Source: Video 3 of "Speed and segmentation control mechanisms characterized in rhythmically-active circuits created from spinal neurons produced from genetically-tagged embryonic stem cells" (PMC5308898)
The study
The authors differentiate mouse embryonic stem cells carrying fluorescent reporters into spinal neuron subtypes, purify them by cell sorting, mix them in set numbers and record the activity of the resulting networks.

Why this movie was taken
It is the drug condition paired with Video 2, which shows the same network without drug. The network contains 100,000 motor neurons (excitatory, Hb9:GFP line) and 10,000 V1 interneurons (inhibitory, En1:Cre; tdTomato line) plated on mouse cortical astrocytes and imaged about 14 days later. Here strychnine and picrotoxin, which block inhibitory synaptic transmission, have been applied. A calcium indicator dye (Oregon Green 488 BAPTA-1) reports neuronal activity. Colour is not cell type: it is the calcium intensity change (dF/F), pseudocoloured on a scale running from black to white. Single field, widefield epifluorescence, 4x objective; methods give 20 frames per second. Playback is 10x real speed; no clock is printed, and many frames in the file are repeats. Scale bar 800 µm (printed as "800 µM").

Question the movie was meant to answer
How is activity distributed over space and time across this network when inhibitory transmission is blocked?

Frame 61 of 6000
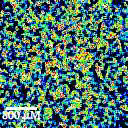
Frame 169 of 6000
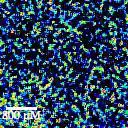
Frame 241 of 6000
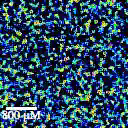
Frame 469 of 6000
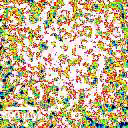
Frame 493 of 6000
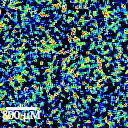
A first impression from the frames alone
Time between cluster onsets scales with the number of bursts in the cluster, at roughly 370 frames per burst. The burst times in the notes give clusters starting near frames 41 (3 bursts), 1141 (2), 1881 (2), 2591 (2), 3521 (3), 4631 (2) and 5401 (2). Onset-to-onset times are about 1100, 740, 710, 930, 1110 and 770 frames. Divided by the number of bursts in the earlier cluster, these give about 367, 370, 355, 465, 370 and 385. Both triplets were followed by the longest cycles. The rule predicts the next cluster near frame 6140, which fits the silence to the end of the file. Inference: each burst may add a near-fixed load that is paid back at a roughly constant rate, for example sodium cleared by the pump, a slow potassium current, or a slow vesicle or metabolic resource. Waiting for a random trigger would not predict this. Caveats: there are only six cycles, one is an outlier, the first cluster may have begun before the recording, and part of the scaling is arithmetic because a third burst itself takes time. The silences after the last burst (triplets 680 and 870; doublets 620, 580, 840 and 720) overlap.

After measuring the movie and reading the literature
Longer burst groups, longer cycles: mostly arithmetic
In one network with inhibition blocked, whole-field bursts came in seven groups of two or three with long silences between, but the apparent rule that each burst adds a fixed recovery time rests on only two triplets and is mostly the extra time a third burst takes.

The tests the rule needs came out against it or could not be run. Silence does not detectably grow with burst count (six silences, p = 0.27; 0.20 after removing drift), no second drug movie exists, and nothing here tests a mechanism.

What is seen: with glycine and GABA transmission blocked, this one network fires as a whole, in seven groups of 3, 2, 2, 2, 3, 2, 2 bursts. Gaps are 50-280 frames inside groups and 580-870 between. Grouping is more than chance: the empty range exceeds exponential gaps (p = 0.046), and short and long gaps alternate (p = 0.0006). The same network without drug (Video 2) shows no such split.

The claimed rule is about 370 frames per burst. Five of six cycles give 355-385, one gives 465. But only two cycles follow a triplet, so even perfect ordering gives p = 0.067. Of the 317-frame lengthening after triplets, 232 frames are simply the longer group and 85 extra silence. Silences overlap: 680 and 870 after triplets; 620, 580, 840 and 720 after doublets. The file's final silence fits either view.

Some results favour the rule. Reshuffling the movie's gaps gives equally tidy values in only 4-6% of trials, before allowing that the rule was chosen after seeing the data. It predicts left-out cycles better than known group length plus a constant silence (87 vs 128 frames), though it is worse than a constant for silence itself.

Printed drug traces, read by eye, are split. In Fig 6D an apparently single event precedes about 61 s of quiet and a group of at least three about 33 s, opposite to the rule. In Fig 6B, from the same network, a lone burst is followed by at least 17.6 s, longer than the 13.8 s per burst just before. In Fig 5C (100:10) larger groups tend to precede longer silences (rho 0.40-0.71, depending on the cut; p 0.03 only at the loosest), but time per burst ranges over 7.7-13.6 s at the middle cut.

The paper plots grouped bursts and draws motor neuron output as irregular but in the text I read does not analyse grouping. The nearest paper I opened, PMC1420316, describes superbursts in cortical cultures; slow recovery after bursts is standard in models. Darbon et al. 2002, on disinhibited spinal cultures, could not be opened.

My reading: grouping and a long recovery are real here and of a familiar kind; a fixed time per burst is mostly arithmetic from six cycles, though a weak count effect is not excluded. Sodium pump, potassium current and vesicle explanations are untested.

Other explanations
(a) Load-and-recovery, silence or cycle set by burst count: about 20%. For: shuffles 4-6%; both triplet cycles total about 1100 frames although group durations are 420 and 240; Fig 5C 100:10 drug trace (eye-read) gives count-silence rho 0.71 (p 0.03, n 9), 0.65 (p 0.17, n 6) or 0.40 (p 0.6, n 4) depending on the cut. Against: silences here, Fig 6D, Fig 6B, and 7.7-13.6 s per burst in Fig 5C (CV 0.21 at the middle cut), not a constant. Pump, K current and vesicles untested. (b) Random single-burst trigger alone: under 5%; gaps are bimodal and alternate, silences far more regular than exponential (p 0.0003, but biased because they were chosen as long gaps). Random triggering after a long refractory period stays open. (c) Slow drift as main cause: about 10%; later silences tend longer (rho 0.6, p 0.21), not significant. (d) Merged bursts from 10-frame decoding: unlikely; decay spans several decoded frames, and some two-frame peaks are an advancing front (2591-2601, 5401-5411).

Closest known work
Nearest opened: PMC1420316 (passages): dense cortical cultures show superbursts, short trains of culture-wide bursts with minutes free of bursts; same grouping, different tissue, no count-to-silence rule in the passages read. Left as new: at most the same grouping in a 100:10 motor neuron:V1 network under inhibitory block, which the source paper already plots; the count rule would be new but is not established. PMC5665536 (opened, passages): sub-bursts within a burst set by fast synaptic dynamics, roughly 10 s interval by slow transmitter recycling; sub-bursts tens of ms apart, not seconds. PMC5808224 (opened, passages): model; adaptation builds during a burst and its decay sets recovery. PMC8855656 (opened, passages): episodic bursting in isolated spinal cord and model, pump and h-currents control episode and interval. PMC7198714 (opened, passages): spinal cultures; its reference list cites Darbon et al. 2002 on disinhibited bursting in spinal networks, the likeliest prior test, which I could not open. PMC5296784, PMC9616794: abstract openings only, sodium pump and activity history.

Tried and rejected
Repeated frames as a timing fault: none among decoded frames (minimum difference 37.7). Group fluorescence area as load: rho 0.54 with silence (p 0.27, n 6), 0.83 with period (p 0.04), but period contains group duration and display saturates. Group duration predicting silence: rho -0.09. Silence predicting next group size: 840 preceded a triplet but 870 a doublet. Video 2 event size predicting next interval: rho 0.00 and -0.07. Detrending silences: p 0.20. Partial events at 2531 and 3321 show activity starting during silence without filling the field; not pursued.

